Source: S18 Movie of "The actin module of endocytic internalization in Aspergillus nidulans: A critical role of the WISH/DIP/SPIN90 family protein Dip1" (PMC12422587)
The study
The authors label F-actin with fluorescent reporters in living hyphae (the tubular cells of the fungus, which grow at their tips), delete or alter genes for actin-associated proteins, and film actin at cortical endocytic patches and in other structures.

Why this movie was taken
It is part of the analysis of a strain lacking Srv2/CAP (srv2Δ), a protein known to speed the disassembly of actin filaments at their pointed ends. Lifeact-GFP reports F-actin. The display is inverted greyscale, so darker means more signal. The left panel is the overview with a boxed hyphal tip; the right panel appears to be the boxed area enlarged. Filmed at 5 frames per second; the printed clock (sec.msec) runs from 00.000 to 119.400, about 2 min. No scale bar is visible. No wild-type hypha is shown for comparison.

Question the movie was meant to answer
In a hyphal tip without Srv2, what forms do the F-actin structures take, where are they, and how do they change over time?

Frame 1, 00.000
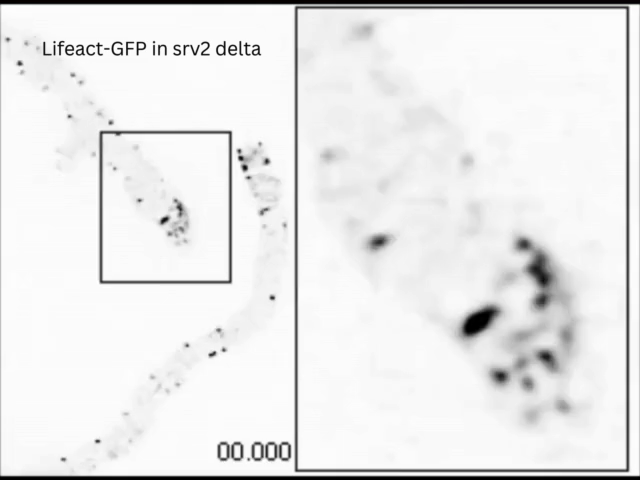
The hyphal tip is a growing cell end that must balance secretion with membrane retrieval. In A. nidulans, secretory vesicles fuse at the apex, and just behind it a subapical collar of cortical patches takes membrane and cargo back in. In each patch, Arp2/3-nucleated branched actin normally assembles, bends the membrane inward and is dismantled, typically within tens of seconds, while formins build the cables that carry myosin-driven traffic. Srv2/CAP works with cofilin to strip subunits from pointed ends and helps recharge actin monomers with ATP. The experiment therefore asks what happens to F-actin when this recycling is impaired.

Without Srv2, the tip still assembles cortical patches and still concentrates them near its end: Lifeact-GFP marks discrete puncta there, partly merged into a chain along one flank, with only sparse puncta farther back. The foremost apex carries weaker puncta. On the opposite flank sits an F-actin body far larger and denser than any patch, elongated and slanting from the cortex into the cytoplasm. It may be actin that has outgrown a patch because disassembly lags, but several clustered patches could look similar. Fainter streaks between the puncta may be filaments or out-of-focus patches. One frame cannot show turnover.

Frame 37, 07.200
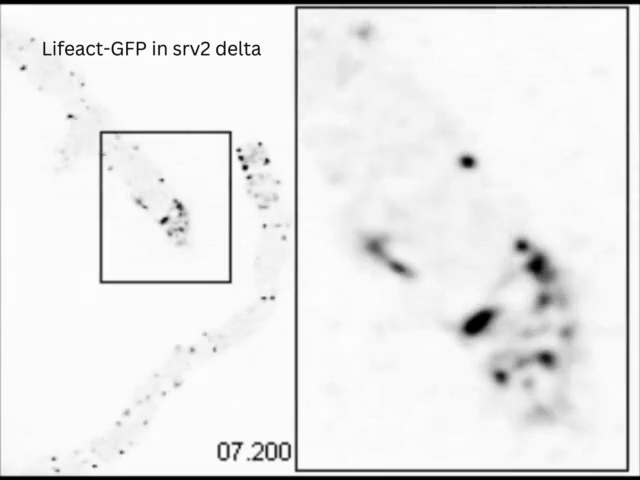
The tip keeps building new actin without Srv2, and in two different forms. On the flank behind the collar, a barely detectable site gains Lifeact-GFP steadily over about 7 s while staying in place and compact, as expected of an endocytic patch assembling branched actin. So loss of Srv2 has not stopped assembly at this site.

On the opposite flank, the isolated punctum first dims and spreads, then between about 5 and 7 s gives way to a thin, elongated F-actin structure reaching toward the tip. Patch actin may have grown into a tail that is not being trimmed, but a cable or bundle moving into focus would look similar.

The dense body holds its place and slant, though its signal is near saturation and could hide internal turnover; 7 s is also too short to call it abnormally long-lived. A faint strand recurring between it and the opposite collar favours filaments for at least that streak.

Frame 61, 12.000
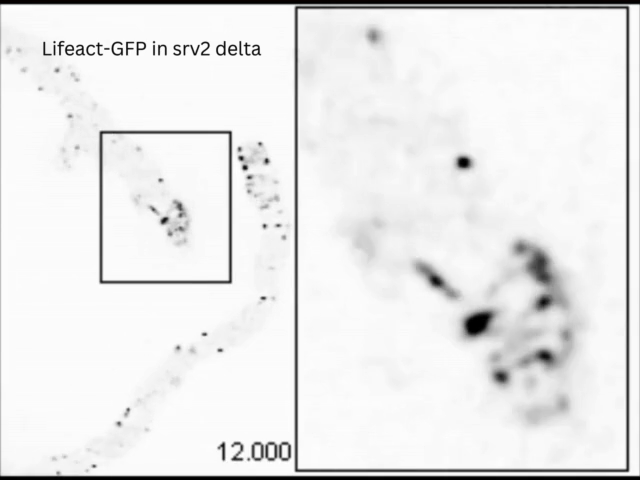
The thin F-actin structure is mobile: it advances toward the tip and comes free of the actin behind it. Its leading end moves forward through the interval, and the structure is longest near 10.4 s. Its rear then separates from a diffuse, fading patch-like mass, leaving a shorter rod close to the dense body by 12.0 s. Actin may be polymerising at one end and being lost at the other, or pushing a vesicle as a comet tail does; a bundle carried or sliding through the focal plane would look similar. Forward progress of both ends makes my earlier picture of an untrimmed tail anchored to its patch less likely.

Turnover also continues in the collar without Srv2: its rearmost punctum loses Lifeact-GFP while a patch nearer the apex becomes more distinct. The flank patch stays in place after its earlier rise, and the dense body persists with only modest shape change, so neither shows clear disassembly yet. Faint strands still arch across the collar, supporting filaments there.

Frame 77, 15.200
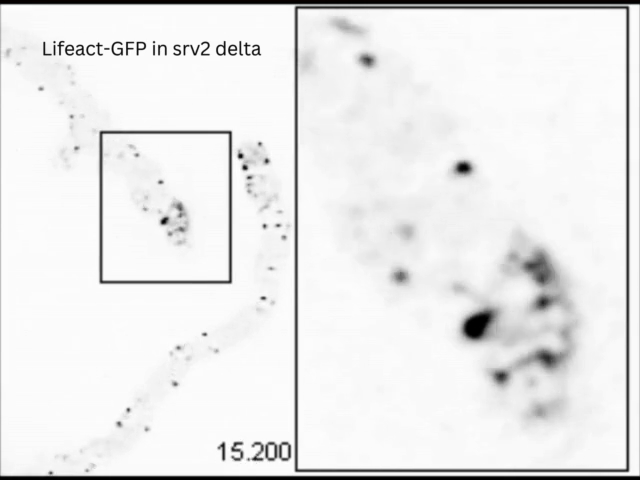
The thin F-actin rod stalls beside the dense body and then largely disappears, so this structure can be lost quickly without Srv2. Its front hardly advances while its rear closes in, slowly until about 13.6 s. It is clearly shorter by 14.2 s, and only a faint remnant is left at 15.2 s. Filaments may be depolymerising from the rear, perhaps through cofilin working without Srv2. However, polarity is not visible, and tilting or sliding out of focus would also shorten and dim the rod.

A second actin structure takes the same route. A punctum forms near the rod's origin at about 12.6 s, holds still for almost a second, then runs tipward from 13.4 to 14.2 s, several times faster than the rod had moved, before stopping and dimming. Its stepwise path favours one travelling patch, perhaps pulled along a track or pushed by actin. Farther back on the opposite flank, a curved actin streak also enters and creeps tipward, so tipward movement is not unique to one rod.

The dense body does not visibly gain from the rod's arrival, though saturation could hide this. It and the flank patch persist, while a clearer strand links two patches near the apex.

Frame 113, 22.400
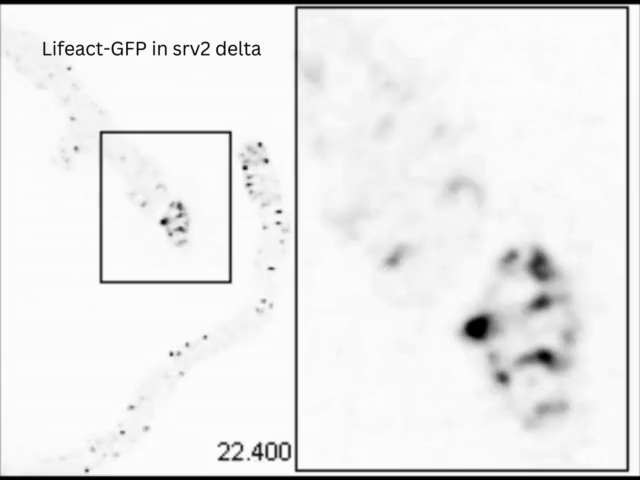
The hyphal cell completes an apparent endocytic patch cycle without Srv2. The flank patch that assembled in the first 7 s shifts slightly inward and toward the tip by 17.6 s, then flickers in place. From about 21 s it loses most of its Lifeact-GFP within a second or so, leaving a faint arc by 22.4 s. The shift could be internalisation with actin still on the vesicle, and the arc leftover filaments, although leaving focus would also dim it. Its roughly 20 s span shows no gross block to disassembly, perhaps because cofilin and its other partners suffice here.

The second actin streak moves too. It reaches the patch farther back on this flank at 16.0 s, emerges on its tipward side by 16.4 s and fades by about 17.4 s. Passing the patch without stopping suits a mobile filament bundle, although an old streak ending and a new one starting there would look similar.

The dense body outlasts both, becoming slightly more compact without weakening. In the collar, the strand near the apex strengthens around 18.8 s, then its link to one patch breaks, so filaments there remodel within seconds. At the collar's rear, beside the fading punctum, a separate site steadily gains actin and is a distinct patch by 22.4 s.

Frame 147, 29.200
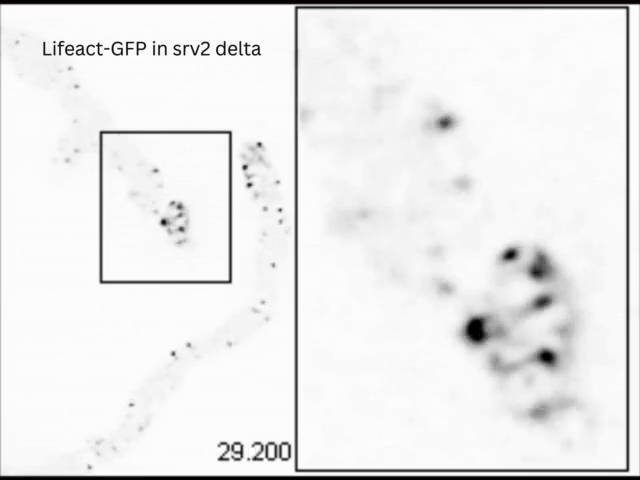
The hyphal cell clears and then restarts cortical actin in the shaft behind the collar without Srv2. The flank patch's leftover arc disperses within about 2 s, and the elongated punctum on the opposite flank smears into a diffuse cloud and vanishes by 24.6 s, as expected if its filaments were being disassembled. After a brief lull, new weak sites appear from about 27 s. By 29.2 s one farther back has become a distinct patch, with a fainter one near where the first patch dissolved. The collar stays sharp throughout, so a general focus shift is unlikely.

The collar mostly keeps its patches: its rearmost flank patch strengthens and compacts. Near the apex the broken strand re-forms, while the patch at one end weakens into a hook, suggesting that actin shifts between patch and filament forms, though neighbouring filaments could overlap. A faint strand again reaches from the dense body toward the collar. That body remains strong at 29 s, increasingly unlike the patches turning over behind it.

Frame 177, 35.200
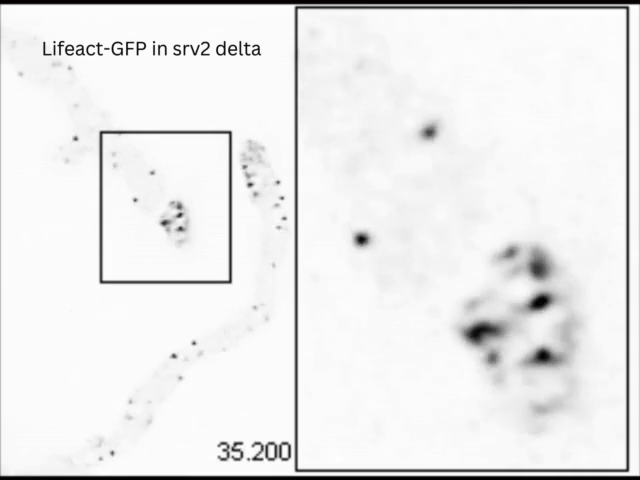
The dense body in this Srv2-less tip is finally reorganising. From about 30 s it sends a broad wisp of F-actin inward, toward a patch across the collar. It stays compact until about 33 s, then by 35.2 s it has spread into an uneven, elongated mass with a weaker core. Its actin may be growing out as filaments or starting to come apart, so it is long-lived but not static; a cluster of patches separating would look similar.

Elsewhere in the collar, the rearmost patch fades and stretches after 34 s while the patch across from the dense body strengthens. The strand near the apex thins, leaving a punctum at one end and a broad-footed patch at the other.

In the shaft, two puncta sharpen, but one disappears and reappears within about a second, probably too fast for full disassembly and rebuilding, so movement through focus is likely. My earlier reading of shaft clearing as disassembly is therefore less secure.

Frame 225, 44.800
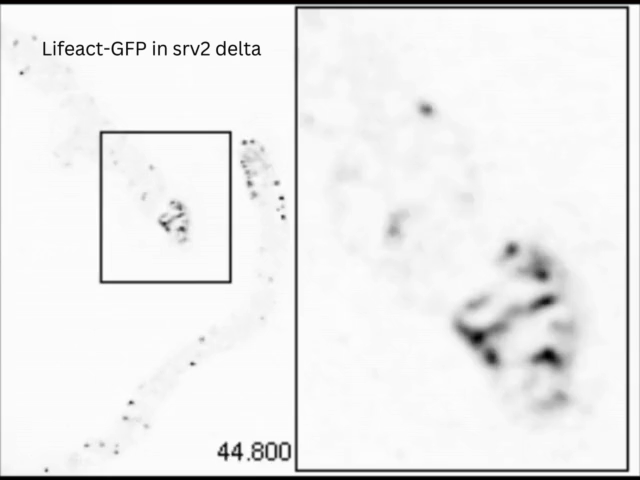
The tip without Srv2 now builds a branched F-actin network across its collar, and the dense body is its hub. A thin link joins the body to the patch on the opposite flank by 36.8 s and lasts through 44.8 s. The body's core narrows into a Y, with arms along the cortex to a neighbouring apical punctum and inward to the link. This favours outgrowth or unpacking into filaments over simple dissolution; slow pointed-end disassembly could let them accumulate. However, Lifeact-GFP also shows mesh-like actin cables in A. nidulans tips that have Srv2, and overexpressed Lifeact-GFP can itself make stable tip meshes (PMC4860496), so the web alone need not be a mutant defect. The two-legged patch near the apex persists too.

In the shaft, actin still turns over or moves. One flank patch shifts away from the tip, dims at 38.4 s and is gone by 40.0 s. The opposite punctum also moves back, fades at 43.2 s and partly returns, so focus still matters. Faint new actin appears between them and becomes elongated by 44.8 s.

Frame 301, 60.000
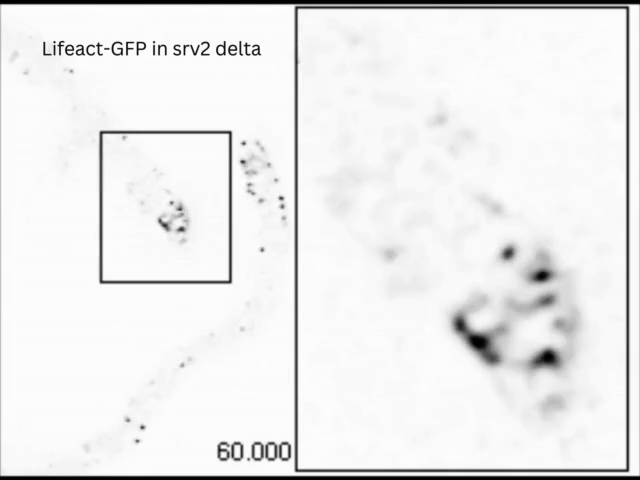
The Srv2-less tip now keeps two speeds of actin turnover side by side: a long-lived collar network and brief patches in the shaft and near the apex. The dense body is still the hub at 60 s, but its Lifeact-GFP spreads along the cortex, turning the Y into a thick bar along the membrane. Its inward link thins, gaps near 52.4 s, partly returns, and by 60.0 s is broken, leaving a stub on the body and a curved tail on the opposite patch. Filaments may be severing or losing subunits and regrowing there, although a thin strand tilting out of focus would also gap. A faint thread returns around 54 s between the body's apical end and the two-legged patch, where a stronger strand lay in the first half minute, so a lost link can partly re-form at its old site.

In the shaft, the faint elongated actin condenses into a sharp patch by 48.6 s, dims near 51 s, brightens again near 52.4 s, shifts toward the tip as it fades, and is gone by 57.4 s. The second peak means focus or renewed assembly must contribute. Just ahead of the two-legged patch, another small patch appears near 50 s and fades by about 57 s. Both are brief, so slow clearance looks confined to certain collar structures.

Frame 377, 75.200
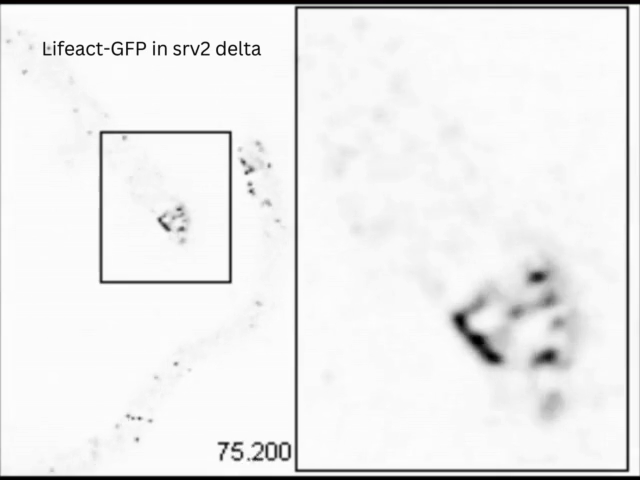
The Srv2-less tip keeps its dense flank actin but clears a long-lived patch on the opposite side of the collar. The rearmost patch there, which built up over the first half minute and had stayed strong since, drops at 63-65 s, sharpens again at 66-68 s and is gone by 69.4 s, apart from a faint trace near 71 s. Its flicker suggests movement through focus before loss. It lasted far longer than the shaft patch that cleared at 22 s, but its loss shows that collar actin can also be removed without Srv2.

The dense body's knobs stay joined in a nearly continuous cortical bar, and an arm from its rear end grows stronger and reaches inward, giving a V by 67.6 s that persists. Filaments may be growing or bundling there faster than their pointed ends are stripped, although neighbouring patches that stay lit could merge into the same shape. Across the hypha, the curved tail persists as a strand and gains a bead at its inner end by 75.2 s, near the arm but still separated from it. The faint thread to the two-legged patch is lost and that patch becomes more compact, so only some links are stable.

The shaft is quiet, with no distinct patch. The weak apical actin stays at its low level, with no clear new assembly.

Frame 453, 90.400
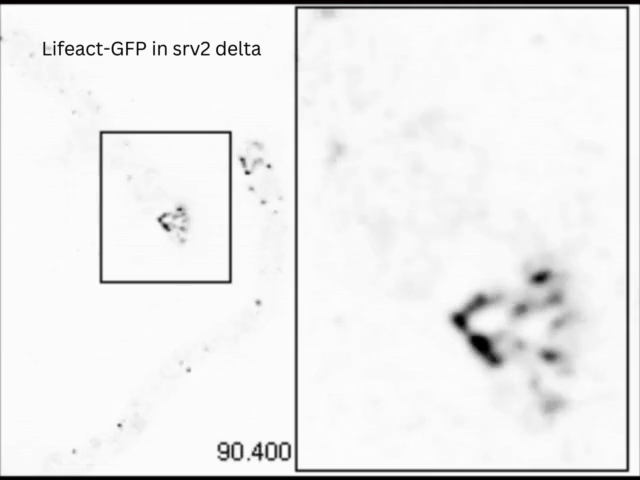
The Srv2-less tip keeps its dense flank actin while other collar structures weaken. The V's inward arm lengthens and strengthens until, around 85-88 s, a faint bridge nearly joins it to the opposite strand. By 90.4 s that bridge is fainter and the strand is again split into beads. Filaments may be extending and then severing or depolymerising there, though tilting through focus could also make and break a faint link.

The cortical bar narrows between its rear knob and main mass. My earlier picture of a continuous bar therefore now looks less secure: it may be a cluster of dense actin sites joined by filaments. Its flank carries about a quarter more Lifeact-GFP than at 36 s, although the diffuse shaft signal has fallen to well under half, so actin there is held or replenished. Near the apex, the two-legged patch behaves differently: it loses about a third of its peak signal as it spreads into an arch and then rounds up, so long-lived sites do not share one fate. A faint chain extends from the weaker apical patch.

In the shaft, weak puncta reappear from about 82 s. Three are visible at 87.8 s, but only one remains, faintly, at 90.4 s. None matures into a strong patch; these could be weak, short-lived assemblies or patches crossing focus, and bleaching would make them look weaker.

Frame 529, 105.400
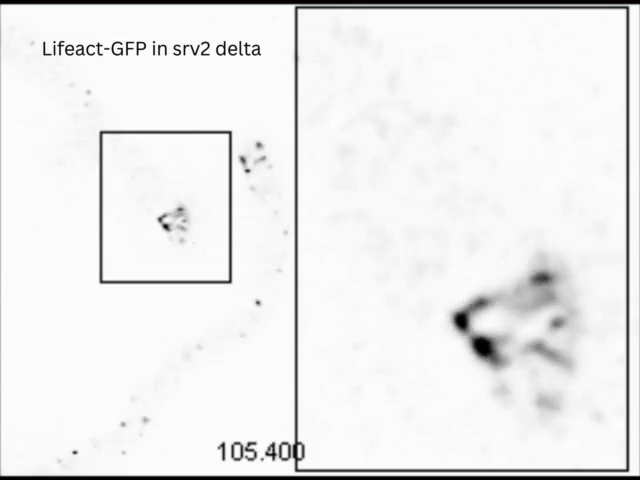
The Srv2-less tip keeps its dense F-actin sites while the filaments between them stay weak and become blurred. The V's inward arm reaches out again, and by 98.0 s a near-continuous strand runs across the hypha to the opposite flank patch. By 105.4 s the beaded strand on that side has become a diffuse haze, with little change in the total link signal. The filaments may be severing or unbundling faster than the fragments are cleared, which would fit poor pointed-end disassembly, though a web turning out of focus would also blur.

The cortical bar thins to a narrow neck between its rear knob and a rounder main mass, strengthening the view that it is a cluster of persistent actin sites rather than one bundle. Near the apex, the two-legged patch, now much weaker than in the first minute, stretches at 100.4 s, rounds up by 102.8 s and is a slanting rod at 105.4 s. Such rapid switching could be filament growth and loss, or a short bundle tilting.

In the shaft, faint puncta come and go without maturing. Strong actin is therefore seen only in the collar, but the diffuse signal has fallen to about a third of its starting level, so bleaching could hide weaker shaft assembly.

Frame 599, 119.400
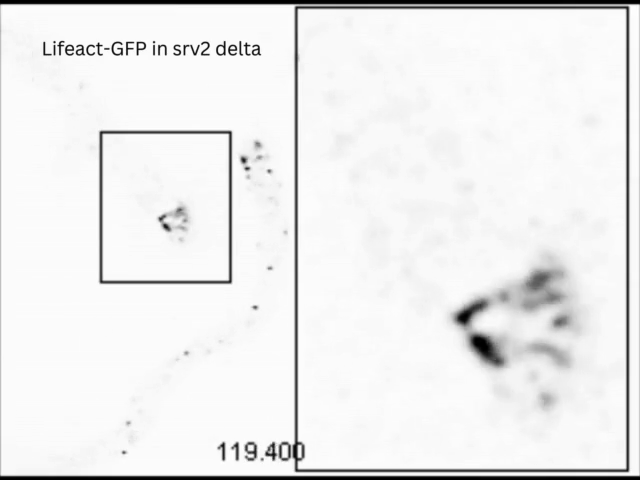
The Srv2-less tip ends with its dense flank actin still in place but more clearly divided. The rear knob loses its round shape as Lifeact-GFP shifts into the inward arm, forming one tapering bar by 119.4 s, while the main mass elongates along the cortex. The neck between them fades to a faint bridge, further supporting a cluster of sites over one bundle.

The arm links to the opposite flank patch around 107.8 s, then the link narrows to a bead within faint haze. That patch, strong until about 110 s, dims, and the haze beside it resolves into streaks. Patch actin may be unpacking into filaments, though tilting could contribute. This also weakens my severed-fragment reading of the haze, since unresolved filaments would look similar. Near the apex the rod bends into an arc that persists at about half the two-legged patch's original peak.

The shaft stays without strong patches. Over two minutes, actin assembles and is cleared at different rates: about 20 s for a shaft patch, most of a minute for the collar's rear patch, a slow decline near the apex and no decline on the dense flank. Its links remodel over seconds to tens of seconds. Slow or replenished pointed-end disassembly fits the dense flank, but attributing this to Srv2 loss needs wild-type hyphae.

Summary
A hyphal tip secretes at its apex and retrieves membrane in a collar just behind, where branched actin assembles at endocytic patches and must then be dismantled so its subunits can be reused. Srv2/CAP normally assists that recycling. Without it, this tip still built and cleared actin, at very different speeds. A flank patch rose over 0–7 s, shifted slightly inward at about 15–18 s and was mostly lost by 22.4 s. A thin rod moved tipward from about 7 s and largely vanished by 15.2 s; a punctum (13.4–14.2 s) and a second streak (about 13–17 s) also ran tipward. The collar's rearmost patch built up by about 29 s and was lost by 69.4 s. A dense cortical body stayed compact until about 33 s, spread by 35.2 s, became a Y by 44.8 s and a V by 67.6 s, and ended as two masses joined by a faint neck, with no loss of signal from that flank. Links across the hypha came and went over seconds to tens of seconds. Slow disassembly could explain the persistent flank, but so could continual replenishment, and focus changes could mimic some losses and broken links.

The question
The movie answers it partly. F-actin takes the form of compact cortical patches in the shaft and collar (00.000, 15.200), transient rods and streaks moving tipward in the shaft (about 7–17 s), and dense bodies, bars and connecting strands confined to the collar (35.200, 75.200, 119.400). A shaft patch lasts roughly 20 s and a collar patch most of a minute, whereas dense actin occupies one collar flank for the whole two minutes. Whether strands are filaments, merged patches or endocytic tails is not clear, and neither is their polarity. This movie has no wild-type hypha. In the paper's Lifeact-GFP movies not labelled as srv2Δ, a growing tip also keeps a dense collar for two minutes (S5) and strands can connect patches (S8), so neither feature alone shows the effect of losing Srv2.

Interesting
First, the collar and tip do not advance between 00.000 and 119.400, whereas the S5 tip, filmed at the same rate for as long, extends by roughly 0.8 of a hyphal width. Growth here may be paused by the mutation, trapped actin or a local stress. I am sure of the lack of advance but unsure of its cause. Measuring growth in many wild-type and srv2Δ hyphae under equal illumination would test this.

Second, the dense flank gains about a quarter in Lifeact-GFP from 36 s to the end, while the two-legged patch near the apex loses about half of its peak and the diffuse shaft signal falls to about a third. Uniform bleaching alone cannot explain opposite trends, so the dense flank is probably collecting actin. Confidence is moderate, because the early signal is saturated and Lifeact-GFP can itself make stable tip meshes when overexpressed (PMC4860496). Unsaturated imaging at low Lifeact levels with photobleaching recovery would help.

Third, the rod resembles the “actin worms” that the authors describe leaving patches in both directions in another srv2Δ tip (S20). Worms also appear in their movies not labelled as srv2Δ (S9–S11), so worms alone are not diagnostic. Whether they push vesicles or are sliding bundles is unknown. Worm counts per hypha, and fast z-stacks with FM4-64 and Arp2/3 or formin markers, could separate these.

